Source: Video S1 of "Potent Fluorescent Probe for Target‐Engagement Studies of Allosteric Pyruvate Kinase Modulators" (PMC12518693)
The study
The authors make small fluorescent molecules designed to bind an allosteric pocket of the liver isoform of the metabolic enzyme pyruvate kinase (PKL), and test whether they can be used to follow binding of unlabelled compounds to the enzyme, with purified protein and in living cells.

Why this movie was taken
It is part of the cell tests of one tracer, compound IV (LumiPK). Live HEK293 cells are filmed by confocal microscopy after the tracer is added to a final concentration of 1 µM. Green is the tracer's own emission, excited at 488 nm; there is no other marker. Its dye is environment-sensitive: dimmer in polar, watery surroundings, so brightness depends on surroundings as well as amount. Single panel. The printed clock, read as min:s, runs from 01:12 to 06:09; recording is said to begin immediately after addition, but how the clock relates to the moment of addition is not stated. Scale bar 20 µm.

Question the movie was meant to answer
Does the tracer's fluorescence in the cells change over time after it is added, and if so, how fast and where?

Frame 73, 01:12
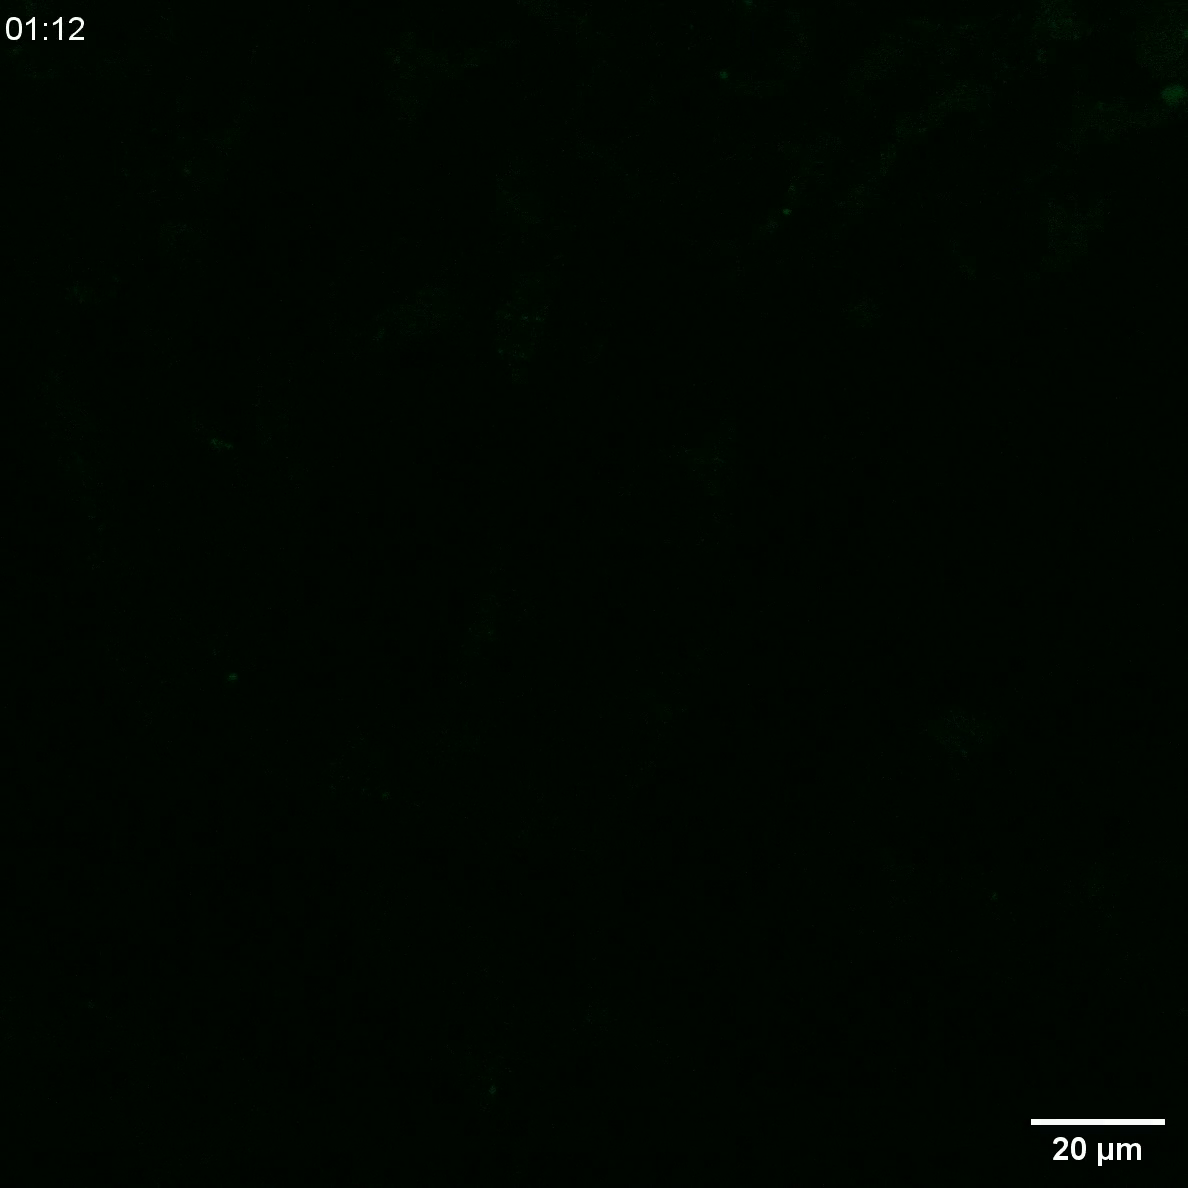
HEK293 cells, a human embryonic kidney line, run glycolysis in the cytosol, where pyruvate kinase performs the last step, passing phosphate from phosphoenolpyruvate to ADP to yield pyruvate and ATP. The liver isoform, PKL, is a tetramer tuned by allosteric ligands, and LumiPK is built to occupy one of its allosteric pockets. HEK293 cells are generally reported to rely mostly on the M2 isoform, so PKL may be only a small part of what the tracer meets here. To reach the enzyme, the tracer must cross the plasma membrane, and on the way it can also partition into lipid membranes or droplets. Its dye brightens in any sufficiently nonpolar site, so the experiment probes uptake and local environment together, and brightness alone cannot prove PKL binding.

The cells stay almost dark for the first minute on the clock, with only sparse specks and grainy spots that neither grow nor brighten, probably autofluorescent organelles excited at 488 nm. From about 01:09 to 01:12 a diffuse, cell-shaped glow begins in the cluster toward one corner while cells at the opposite side remain at baseline. New signal against a flat baseline is best read as the first tracer reaching and entering those cells. The medium shows no bright pool, as expected for dilute tracer dimmed by water.

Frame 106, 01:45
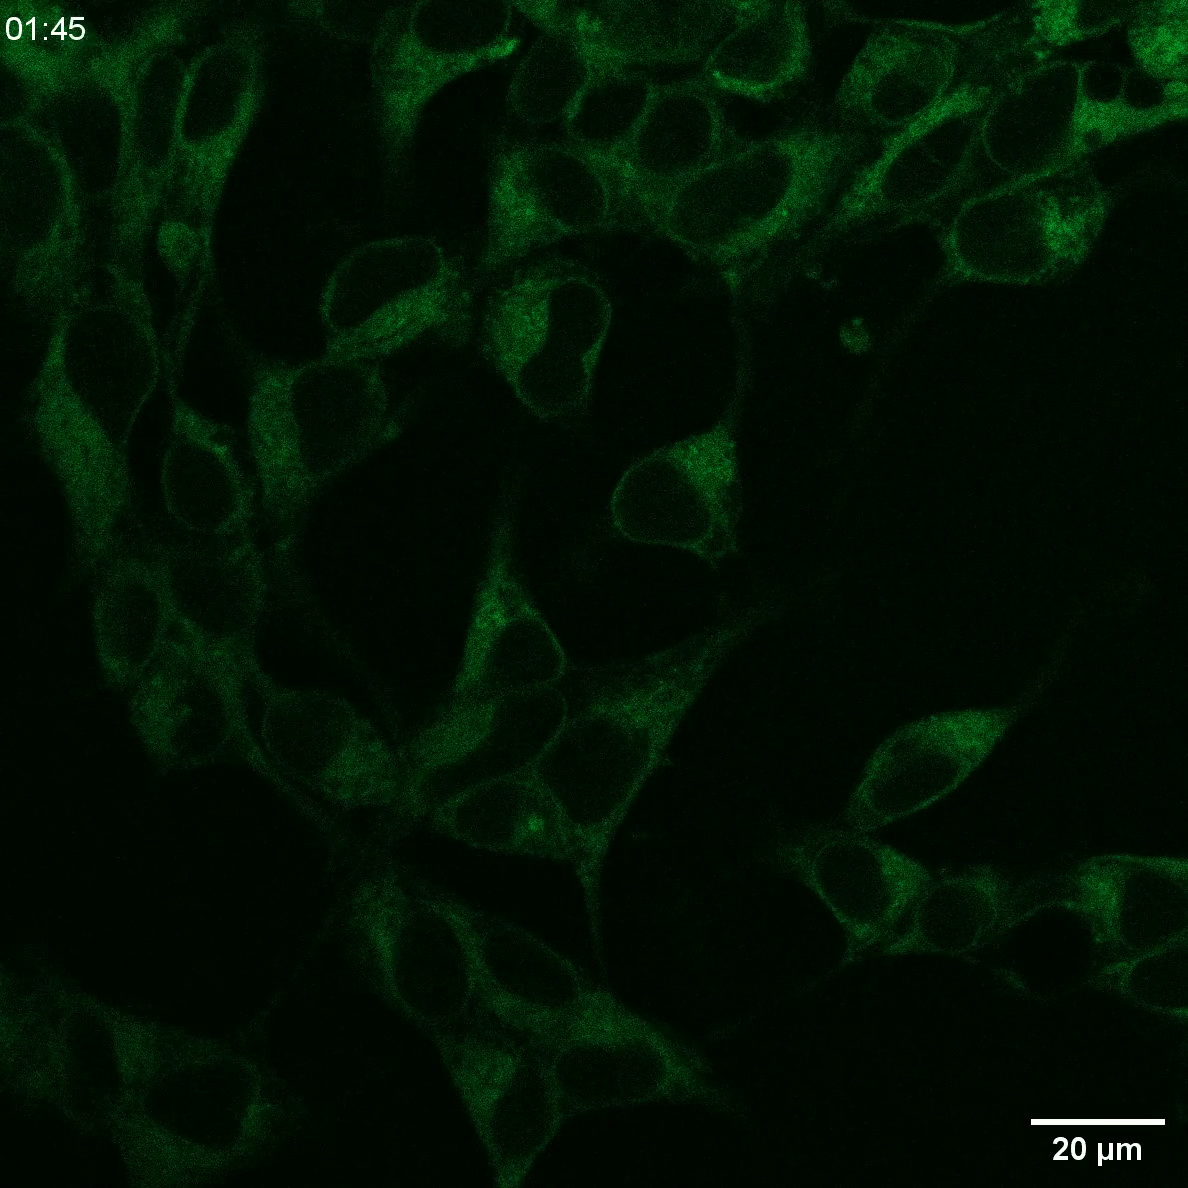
LumiPK has entered essentially every cell in view within 33 seconds and is now emitting from the cytoplasm. The cells do not light together: those in the corner cluster that glowed first lead, and those diagonally opposite follow about 15 seconds later, some 200 µm away. Such a graded lag points to tracer spreading through the medium, so delivery sets part of the timing. Once reached, spread and clustered cells fill alike, which suits a small molecule diffusing across the plasma membrane better than endocytosis, which would first give scattered vesicles.

The nuclei are much dimmer than the cytoplasm, even though nuclear pores normally admit molecules this small, so the nucleoplasm probably offers few sites that retain or brighten the dye. Signal is strongest in grainy cytoplasm beside the nucleus, and thin rims outline many nuclei, suggesting endoplasmic reticulum and nuclear envelope, though a thin cytoplasmic layer could look similar. Cytosolic pyruvate kinase could contribute to the diffuse component, but membrane partitioning would also give this pattern, and nothing here separates them. The medium remains nearly dark.

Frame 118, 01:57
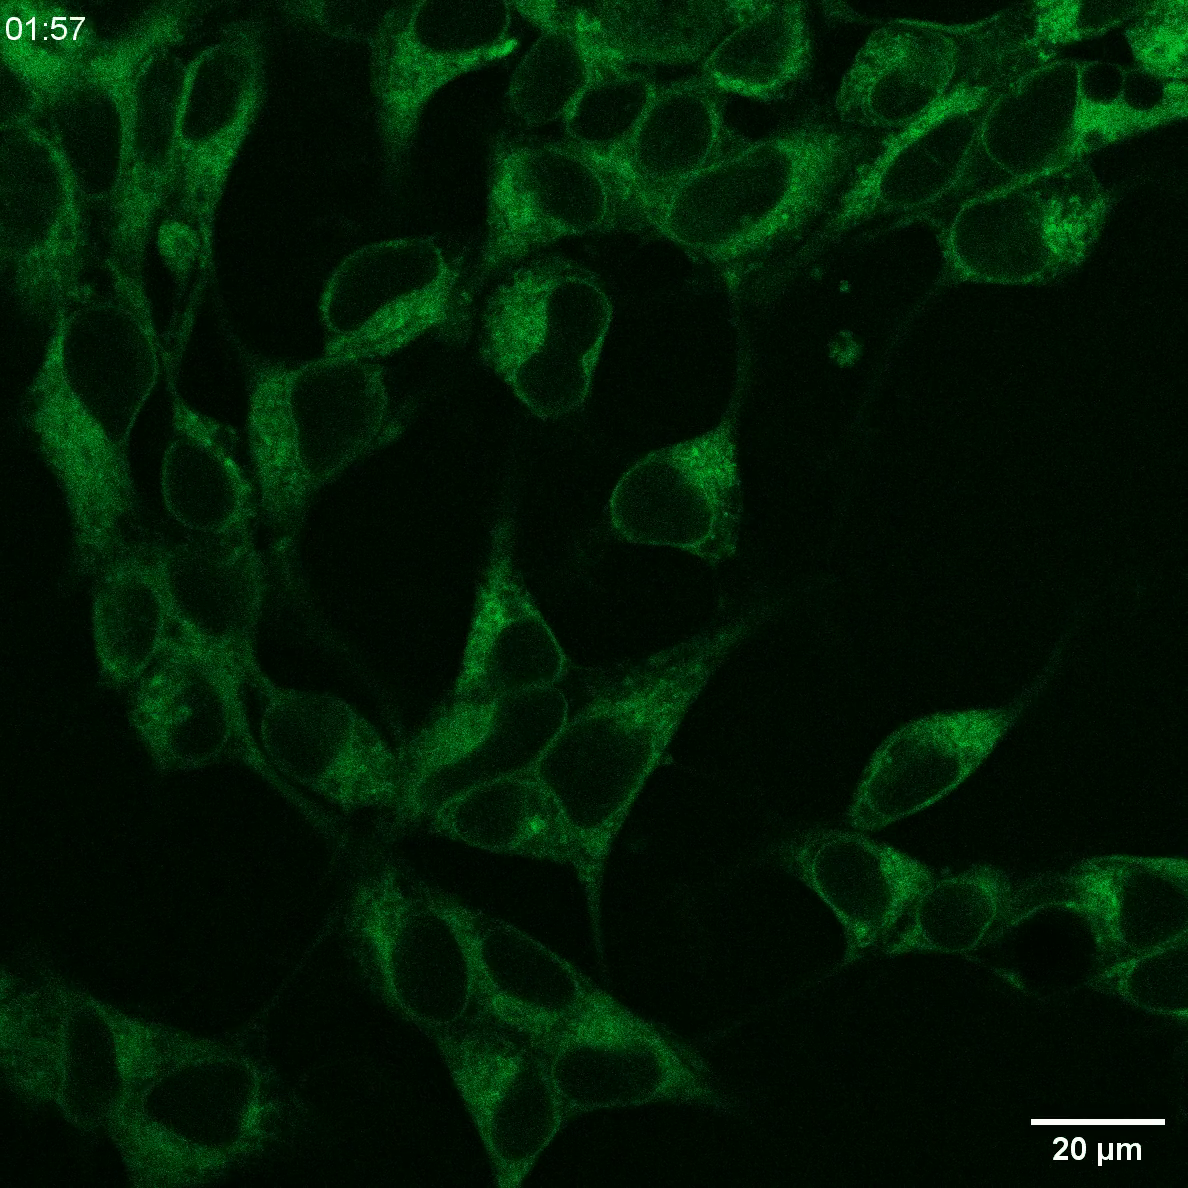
LumiPK keeps accumulating in the cells without reaching a plateau: over these 12 seconds cytoplasmic emission climbs steadily in essentially every cell, while the medium stays dark. The pattern intensifies rather than rearranging, with grainy cytoplasm beside the nucleus still strongest and nuclei still much dimmer. Tracer therefore probably spreads and settles into its intracellular sites faster than it arrives, leaving membrane crossing or mixing in the medium to set the pace. No inward-moving front is visible, and outer cell edges are not brighter than the interior, so little tracer seems to be held at the plasma membrane.

Many nuclear rims are now sharper and nearly continuous, which strengthens the case for the nuclear envelope and connected endoplasmic reticulum, although the stronger signal also makes them easier to see. That favours a sizeable membrane-associated pool, but a contribution from cytosolic PKL remains possible because no competitor or enzyme marker tests it here.

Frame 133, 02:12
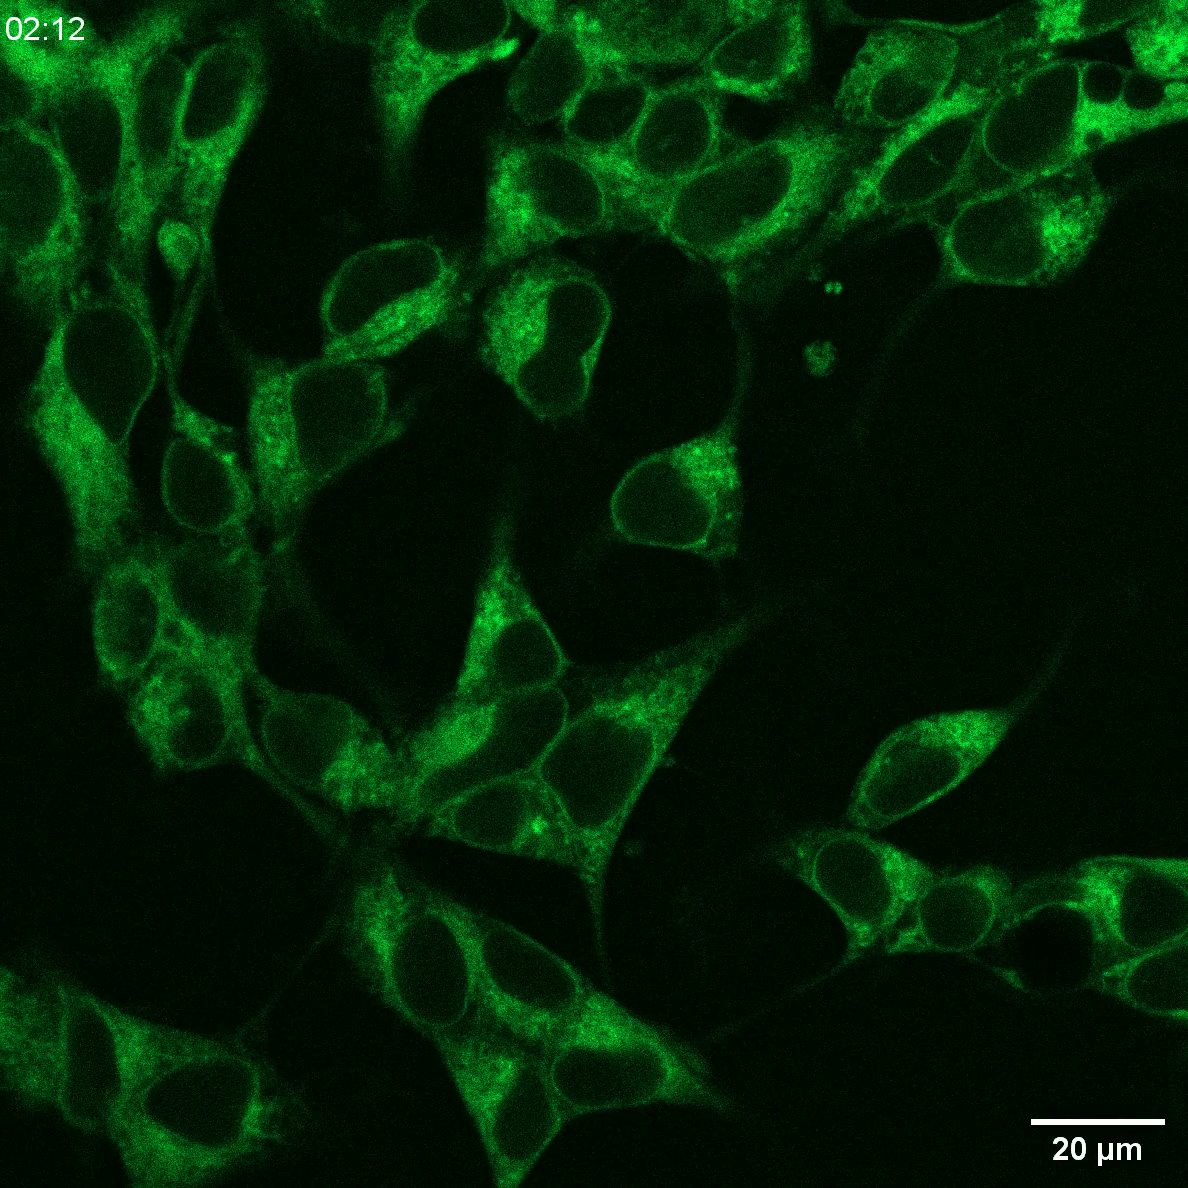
LumiPK is still loading into the cells, and its intracellular sites are not yet saturated: cytoplasmic emission rises gradually over these 15 seconds in nearly every cell, with no jump and no clear plateau. Nuclei gain far less, and their faint haze could be out-of-focus cytoplasm. The unchanged layout again suggests supply limits the rise, although slower filling of binding or membrane sites could also prolong it.

In several cells the cytoplasm beside the nucleus now looks more clearly granular, which suggests organelle membranes, perhaps endoplasmic reticulum or mitochondria, over an evenly dissolved pool. Round inclusions in one cell of the upper cluster stay dark while the cytoplasm around them brightens. Lipid droplets would probably light up this dye, so these are more likely watery vacuoles. Small particles drifting between cells also glow, so emission probably does not require an intact cell, another caution against reading brightness as PKL binding.

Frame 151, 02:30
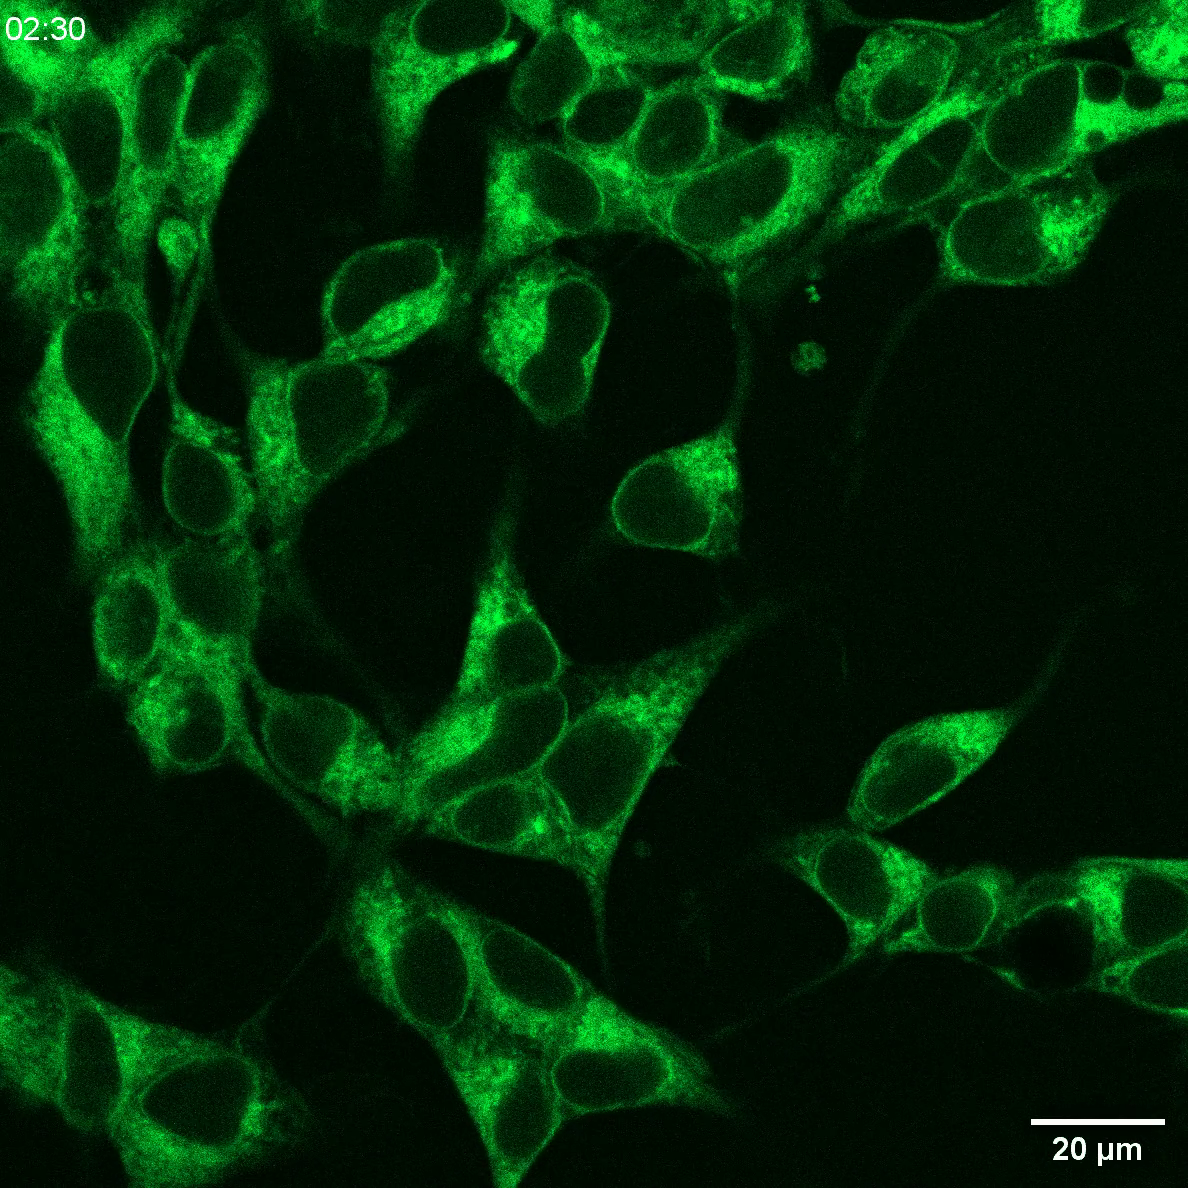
LumiPK continues to load into the cells: emission climbs by roughly a third over these 18 seconds throughout the cytoplasm of isolated and clustered cells alike, still without a clear plateau. The distribution barely changes, so the tracer is filling the same sites more fully rather than moving to a new compartment. Nuclei gain few counts but rise in about the same proportion as the cytoplasm, so the contrast between them persists, as expected if the two compartments share tracer quickly or if the nuclear haze is stray cytoplasmic light. The inclusions in the upper cluster are darker still than that cell's own nucleus, which fits watery vacuoles and suggests that the nucleus may hold a small real pool.

One nucleus in that cluster is crossed by a faint thin line, probably a fold of the nuclear envelope reaching inward. Such a fold would carry membrane and some cytoplasm into the nucleus, so it fits a membrane-associated pool without excluding a cytosolic one. A compact spot beside one nucleus in the central group also brightens where it already stood out, perhaps a lipid-rich or endolysosomal organelle. The cells neither round up nor bleb, so uptake causes no obvious acute damage. PKL occupancy remains unresolved.

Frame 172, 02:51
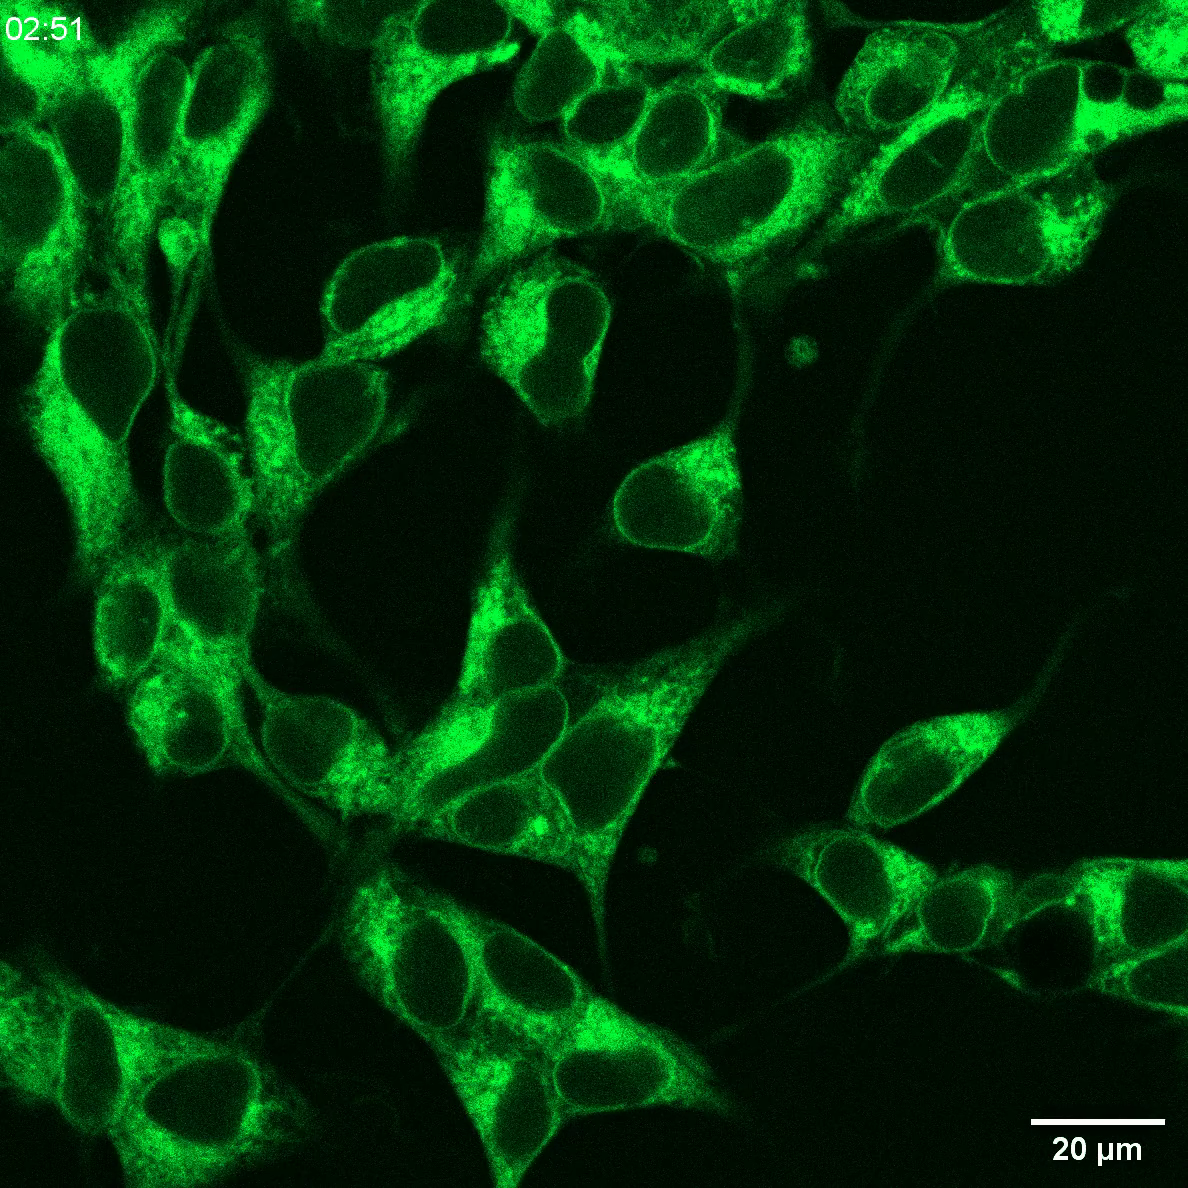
LumiPK is still accumulating in the cells, gaining about a fifth over these 21 seconds in cytoplasm that was already labelled. The slowing is real, because moderately labelled cytoplasm well below the display limit rises at only about two thirds to three quarters of its earlier rate. That fits intracellular sites approaching equilibrium with the medium, though there is no plateau yet, and the brightest cytoplasm is now close enough to the limit to hide some loading.

Nuclei remain much dimmer and their rims stay distinct, while the perinuclear cytoplasm looks more coarsely granular. This strengthens the case for tracer on organelle membranes, without telling endoplasmic reticulum from mitochondria. The compact body beside one nucleus in the central group, about 2 µm across, has reached the display limit, so its further loading can no longer be read. Until then it held a steady threefold lead over its surroundings, so it fills in step with the cytoplasm and probably offers the dye a denser or less polar site rather than gathering tracer late. The inclusions in the upper cluster stay dark. Cell shapes are essentially unchanged.

